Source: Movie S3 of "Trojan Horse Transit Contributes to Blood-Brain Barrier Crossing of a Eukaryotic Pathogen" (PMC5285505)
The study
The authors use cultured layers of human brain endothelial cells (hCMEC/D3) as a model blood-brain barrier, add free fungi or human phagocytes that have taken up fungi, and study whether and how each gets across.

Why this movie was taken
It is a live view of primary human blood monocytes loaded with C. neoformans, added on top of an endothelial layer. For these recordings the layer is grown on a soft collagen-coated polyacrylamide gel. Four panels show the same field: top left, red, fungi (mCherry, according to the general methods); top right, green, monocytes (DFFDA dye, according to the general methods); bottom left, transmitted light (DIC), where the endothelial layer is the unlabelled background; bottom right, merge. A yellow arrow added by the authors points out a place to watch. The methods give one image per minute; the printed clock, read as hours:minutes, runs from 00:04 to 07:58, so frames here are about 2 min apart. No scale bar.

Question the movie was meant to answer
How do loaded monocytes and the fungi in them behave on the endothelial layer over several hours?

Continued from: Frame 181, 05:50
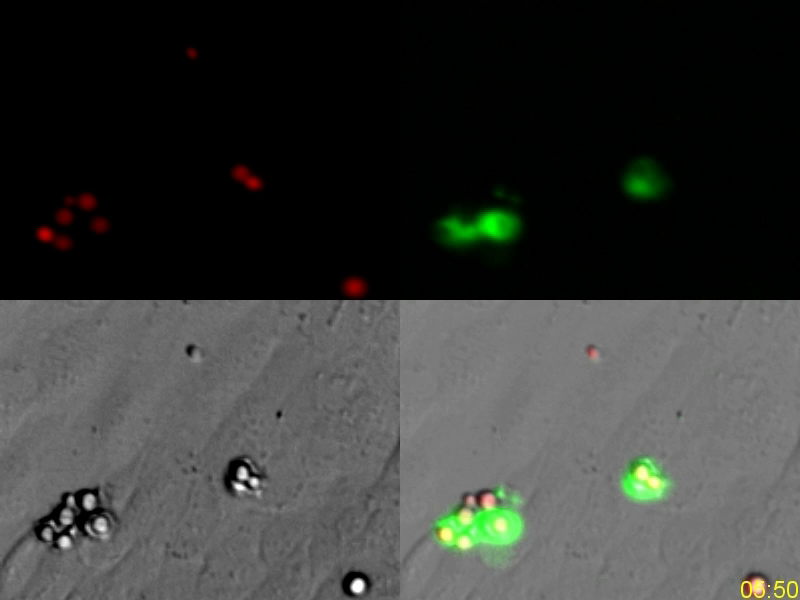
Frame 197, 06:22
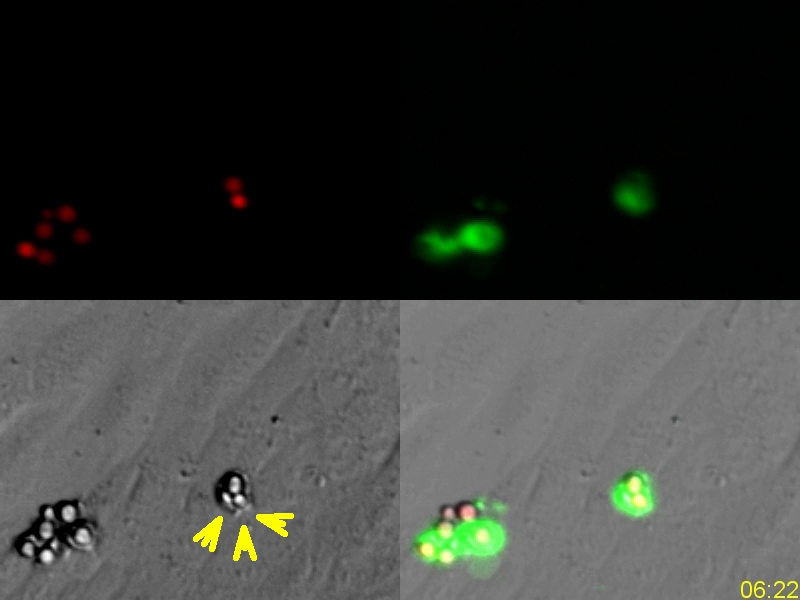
The arrowed monocyte is probably extending a small protrusion onto, or possibly into, the endothelium. Beside the new arrowheads, a pale spot at the cell margin widens into a small lobe by 06:22, while the opposite side stays strongly rounded. The authors use similar arrowheads in companion recordings for membrane activity that precedes crossing. Over the interval the cell advances toward that side by about a quarter of its diameter more than nearby endothelial marks, so some active crawling is likely. Its fungal pair turns about 35°, mostly after 06:06, bringing one yeast close to the protruding margin. That yeast's mCherry peak rises by about a third while the cluster's brightest yeast dims slightly, so it is probably moving into better focus as the cell reorients. A probing pseudopod or the first step of crossing would both fit; the cell body is still on top and no gap is visible.

The cluster now glides steadily, roughly two-fifths of a monocyte diameter over the layer, with almost no rotation. The neighbour's three fungi keep their arrangement, which weakens incipient expulsion. The external yeast and its small companion also keep their spacing, consistent with bud or adhesion, without clear bud growth. Free yeasts pass uncaptured.

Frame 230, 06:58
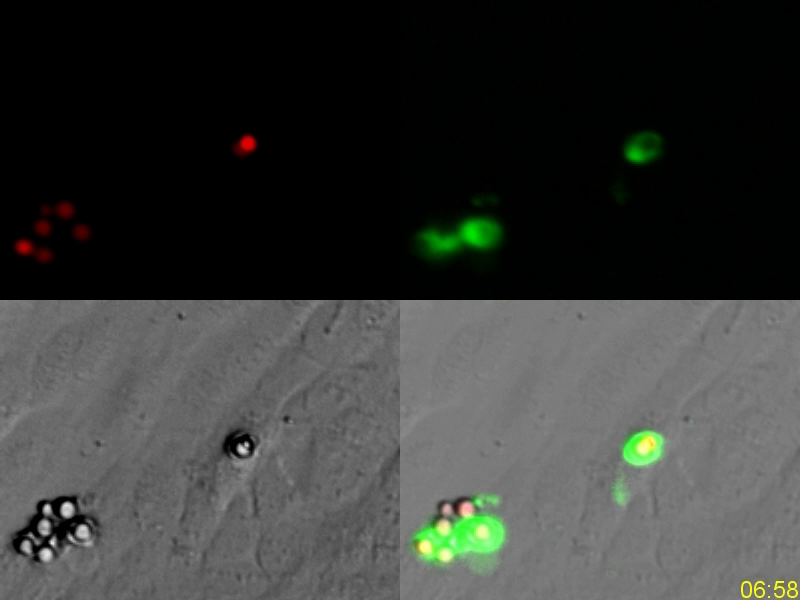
The arrowed monocyte now crawls actively and reorganizes while still tied to the arrowheaded site. It moves slightly more than its own diameter away by 06:48, then edges back, while the cluster barely moves and endothelial marks shift much less. A weakly DFFDA-positive tail trails from the cell at 06:32, is separated from the bright body by 06:36 and stays near the old site. This suggests a still-adherent strand of the cell, or membrane left behind. The 06:22 lobe therefore marks a lasting attachment, either a stuck tail or a protrusion held in the layer.

The cell narrows to a compact oval, its DFFDA gathers on the side facing the strand, and its fungal pair goes from nearly in line to overlapping, so one yeast probably now lies above the other. The bright DIC centres of the yeasts shrink sharply while the cluster keeps its contrast, so the cell may be rolling upright or lowering into the layer; the surviving dark rim does not show crossing. A pale, wedge-shaped area bounded by endothelial outlines, and a short dark line beside it, become distinct next to the strand. They could be a thin sheet of the monocyte, traction on the soft gel or endothelial cells parting; no open gap is clear.

The cluster is nearly still; its external yeast's companion shows no obvious growth, weakening the budding reading.

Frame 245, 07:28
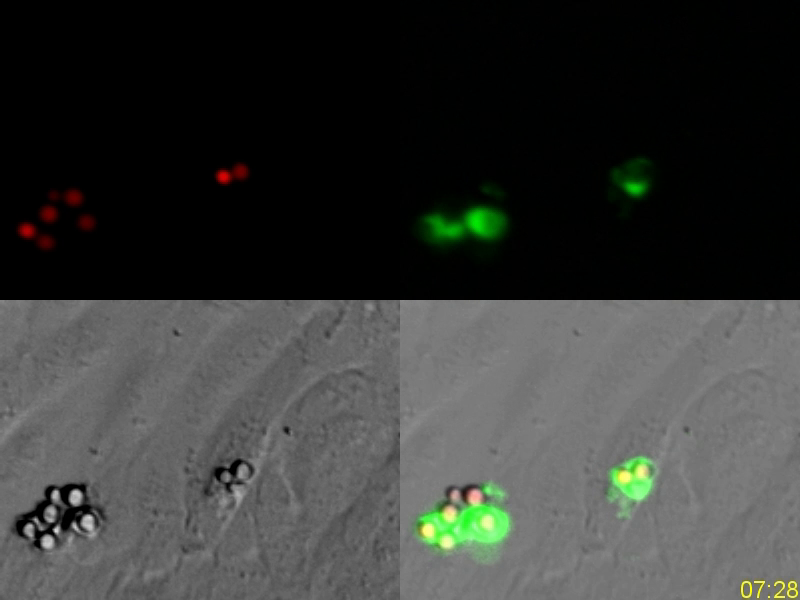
The arrowed monocyte abruptly flattens beside the endothelial border, very probably entering the layer. Until 07:12 it stays rounded and moves back toward its DFFDA-positive strand, while its two yeasts line up almost completely, one above the other. Between 07:14 and 07:20 the dark DIC rim of the cell body disappears and the yeasts lie side by side, each with its own outline and a grey centre. Total DFFDA hardly changes, so the cell has not lysed; the dye gathers into a bright patch near the strand, leaving thin arcs around the yeasts. The cluster keeps strong relief, so a focus change is unlikely.

A tall cell lowering itself would tip a stacked pair sideways, and this state holds through 07:28. A companion recording that the authors label as traversal shows the same change, including lost rim, grey yeasts and retained dye, and crossed leukocytes look dark grey beneath cultured endothelium elsewhere (PMC7911467). Firm spreading on top is still possible, because depth is not resolved, and the route between or through endothelial cells cannot be told. Both yeasts remain within the DFFDA outline, so they are carried along, not expelled.

The cell has rejoined the strand, supporting a persistent anchor rather than discarded membrane. The cluster shifts only modestly, its fungi unchanged in arrangement, so the flattening is local to one monocyte.

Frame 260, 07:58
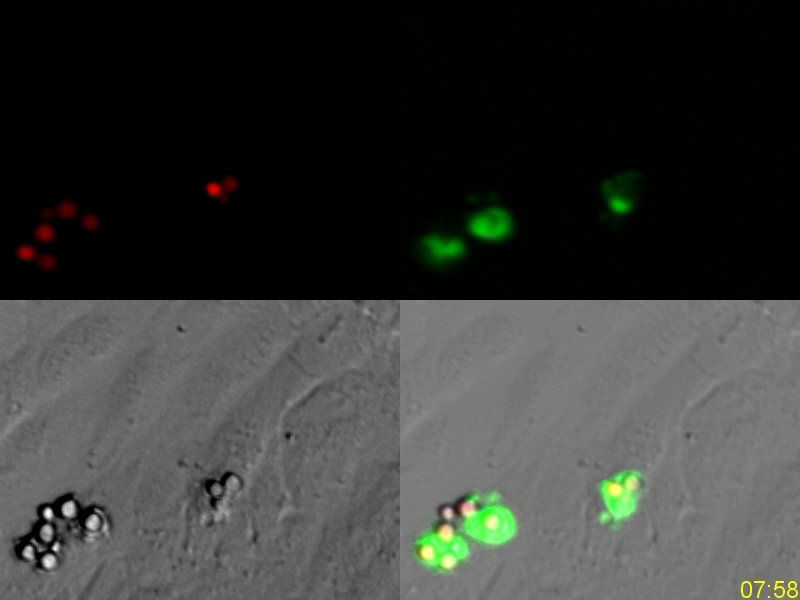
The arrowed monocyte stays flattened, so its low profile is a lasting state rather than a brief change of shape, consistent with a cell wedged into or under the endothelium. Its dark DIC rim has not returned, and its yeasts look greyer than the cluster's bright-centred ones, as expected if they lie at a different depth. It moves about a third of its diameter relative to nearby endothelial marks, toward its DFFDA-positive strand, which shortens to a small blob, so it is probably still motile. Firm spreading on top remains possible. Both yeasts stay within its outline; a faint third mCherry spot beside them could be a bud or a small yeast coming into focus.

The neighbour and lower-edge monocytes partly separate from about 07:38: their merged DFFDA signals part and their centres move about a quarter farther apart, weakening the idea of one firmly bound body. The external yeast still bridges them.

The movie ends without visible expulsion or transfer between monocytes, and with probable but unproven entry by one loaded monocyte.

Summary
Monocytes can leave blood by adhering to endothelium, crawling, and squeezing through or between its cells; *C. neoformans* that survives inside them could ride along. Here, loaded monocytes stayed on a largely intact endothelial layer for hours, moving slowly and reshaping, though fluid or stage drift explains some displacement. Their early DFFDA loss is probably fading of the dye, since companion recordings show it in monocytes that stay intact. The arrowed monocyte advanced by 00:48, then held its place until 01:24. Two others met around 02:50 and turned as a cluster, mostly between 03:16 and 05:22, with a yeast attached outside; they partly separated after 07:38. From 06:22 to 06:58 the arrowed cell extended a lobe and moved about one diameter, staying linked to, or leaving, a strand. Between 07:14 and 07:20 it abruptly flattened beside an endothelial border and stayed low until 07:58, its two yeasts still within its outline and its dye retained. It had very probably entered the layer. One caution: depth is unresolved, so firm spreading on top could look similar.

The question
The movie answers partly. Loaded monocytes stay motile and hold their fungi for hours: the arrowed cell's pair remains within its outline from 00:04 to 07:58, and the monocytes in view show no clear expulsion or transfer. Several free yeasts pass uncaptured. One monocyte very probably enters the layer with its cargo, best shown by lost cell-body relief by 07:20, which persists through 07:58 beside an endothelial border. The clustered pair keeps its relief throughout, which argues against a focus change and shows no such entry. A companion recording labelled as traversal shows the same change, and the same group reports seeing infected phagocytes cross by forming pores in the endothelium (PMC5730104). Complete crossing is not shown here, because no endothelial gap or cell on the far side is visible. One candidate cell cannot give a frequency.

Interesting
1. The arrowed monocyte protruded at one place (06:22), moved away from a DFFDA-positive strand there (06:36–06:48), then returned and flattened near it. The strand could be an anchor at a permissive site. Confidence: moderate for attachment, low for site selection. Test: confocal imaging with labelled junctions and membrane, with integrin blockade.

2. An external yeast stayed with two monocytes from about 03:10 to 07:58 without visible uptake, bridging them even as they separated. Its capsule or position may let it adhere while resisting engulfment. Confidence: high for persistent association, low for mechanism. Test: compare acapsular and opsonized yeasts, using an outside-only fungal stain.

3. Fungal loads barely increased over nearly eight hours: the arrowed cell kept two yeasts, and the neighbour's third was already suspected early. Intracellular growth may be restrained, or budding too small to resolve; a possible bud outside (05:18–05:22) did not visibly grow, and another candidate is only faint at 07:58. Confidence: moderate. Test: three-dimensional imaging with a cell-wall pulse label, compared with free yeasts.

